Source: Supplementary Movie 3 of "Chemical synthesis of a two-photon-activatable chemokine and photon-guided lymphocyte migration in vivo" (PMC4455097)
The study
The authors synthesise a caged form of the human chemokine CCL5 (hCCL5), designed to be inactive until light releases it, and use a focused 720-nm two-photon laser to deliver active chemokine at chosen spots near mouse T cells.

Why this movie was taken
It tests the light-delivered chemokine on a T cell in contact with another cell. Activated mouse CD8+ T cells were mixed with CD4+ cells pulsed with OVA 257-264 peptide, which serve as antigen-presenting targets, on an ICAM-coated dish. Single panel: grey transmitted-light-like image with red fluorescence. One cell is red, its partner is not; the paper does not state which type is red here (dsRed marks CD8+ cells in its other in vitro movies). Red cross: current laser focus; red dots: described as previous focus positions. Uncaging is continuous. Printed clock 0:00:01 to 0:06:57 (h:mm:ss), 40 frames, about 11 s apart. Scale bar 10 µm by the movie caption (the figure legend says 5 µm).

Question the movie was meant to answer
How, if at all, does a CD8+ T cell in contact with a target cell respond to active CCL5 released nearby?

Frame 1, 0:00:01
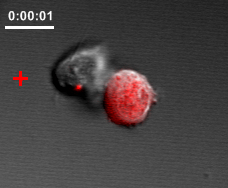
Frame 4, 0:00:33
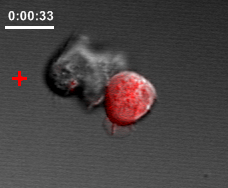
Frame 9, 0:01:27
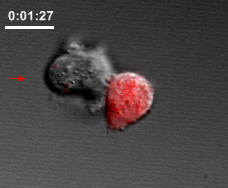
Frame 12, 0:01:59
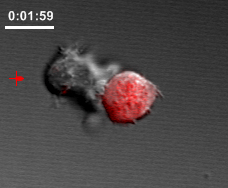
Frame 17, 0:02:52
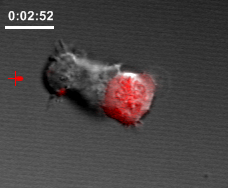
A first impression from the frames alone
The unlabelled cell's edge reverses when the focus stops stepping away. Seen: the focus steps away from the pair by about 1.4 µm up to about 3:13-3:24 and is then essentially fixed. The unlabelled cell's near edge creeps the same way over that period, is closest at about 3:13-3:24, and recedes from then on. Inference: a cell that senses rising ligand over time could lose its drive once a fixed source makes the field steady or saturating. The reverse cause is equally plausible: the operator kept the focus ahead of an advancing cell and stopped when it stopped. That would hint that the unlabelled cell was the one being tested, which bears on the open identity question. Much of the creep came in the first half minute, and this is a single coincidence.

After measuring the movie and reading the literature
Cell edge turns back as laser mark stops
In one T cell touching a target cell, the edge nearest the laser crept forward and turned back just as the drawn laser mark stopped, but the same edge had already turned back once while the mark was moving, so the timing does not show that the stop caused it.

Cause cannot be tested here: there is one engaged pair, one stop of the laser mark, no laser log and no laser-only control. What follows separates what is seen from what is inferred.

Seen. A T cell touching a target cell advances its near edge towards the mark, is nearest at frame 20 and retreats about 18 px (3.7 µm) by frame 36. The mark moves 1.4 µm and stops at frame 20. A two-line fit puts the edge break at the same frame. A background speck excludes drift. The first reader's observation is therefore correct.

The reading that the stop removed the cell's drive is not supported. The edge turned back twice, and 1 of the 2 reversals, at frames 4-7, came while the mark was still stepping away. Most of the advance came in the first 33 s, when the mark moved one pixel. Over frames 9-20 edge and mark advanced together, about 5 µm apart. An operator following the cell would give this, and the legend of Fig. 2a says that the focus was manually placed ahead of the leading edge, for another movie.

The mark may be a poor clock. In Movie 4 it travels at constant speed for two minutes with dots only at the ends, which suggests drawing between recorded points. Movie 3's mark is also nearly linear over frames 1-20, with a few dots. Interpolation is an inference.

The partner was moving as well: the red cell's shift starts at frames 15-18, before the turn, and it later returns while the edge keeps retreating. The pair shortens. Simple towing is not shown, because the velocities correlate weakly.

Other movies give no clear repeat in 5 opened, but one measurement goes against me. In Movie 8 a free T cell's front moved back about 1-2 µm after the last small step of the focus, more than I first judged. In an earlier pause of about 35 s the same front advanced, and the body kept advancing throughout, so lamella cycling is a sufficient account. Movie 7 shows no clear retreat, though the overlay hides part of the front.

The source paper reports this pair as insensitive to chemokine and does not discuss the reversal in the passages read; Fig. 2c shows it by eye. The supplement adds nothing on this pair. Dendritic cells persist in steady gradients, an analogy only. Text and Movie 4 make the unlabelled cell very probably the CD8+ T cell.

Conclusion: a real coincidence in one pair, best explained by the mark following the cell while the pair rearranged.

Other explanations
1. Temporal sensing, drive lost when the source stops (about 7%). For: the timing in 1 of 1 stops; in Movie 8 front features move back about 5-7 px on kymographs after the last step at frame 63 (about 1.4-2 µm at 0.28 µm/px; about 1.2 µm by eye on the frames). Against: 1 of 2 reversals in Movie 3 came while the mark was moving; in Movie 8's earlier pause (frames 38-51, about 35 s) the front advanced; in Movie 7 the front stays extended near a slowly moving, then fixed, mark. Movie 8's body kept advancing while the front withdrew, so ordinary lamella cycling fits. These are free cells, not engaged ones.
2. Pair mechanics with a chance match to the stop (about 20%). For: partner shift precedes the turn. Against: frame-to-frame red and edge velocities correlate only between -0.48 and 0.21 over lags of +/-6 frames, so simple towing is not shown.
3. Overexposure, desensitisation or light damage (about 3%). For: uncaging is continuous. No laser-only control opened; untested.
4. Drift or measuring error: rejected by the speck and by three thresholds. Remaining 5%: something else.

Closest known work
Nearest: PMC4455097 (source, opened): this same pair, reported as insensitive. Left over as new is only the description of one brief creep and reversal and its timing against the mark.
PMC9395945 (opened): dendritic cells keep going in steady CCL19 gradients and do not need rising concentration. Same question of temporal versus spatial sensing; different cell, ligand and no partner, so only an analogy against rival 1.
PMC7848080 (opened): chemokine receptors at the T-cell synapse and lost Gαi coupling, citing Molon 2005; bears on insensitivity, has no moving source.
PMC6339918 and PMC10264576: seen in search only, not opened.
Seven searches returned no report of a T cell front reversing when an uncaging focus stops; that is a limited search.

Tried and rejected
First edge measure included the laser cross and was discarded for f1-12, redone in a check. Automatic gap in Movies 7 and 8 was noisy. My first reading of Movie 8, a drift back of at most 3 px, was too low; sharper kymographs show about 5-7 px. Edge speed in f1-20 was -0.65 px/frame on steps of the drawn mark (7 steps) and -0.47 otherwise: slightly in favour of a link, but drawn steps are pixel rounding, so it is no test. Towing by lagged correlation: not supported. Keyframes only at start, middle and end: dropped, as dots appear at other frames. 'Artefact' is my label for the link between edge and mark; the edge movement itself is real.

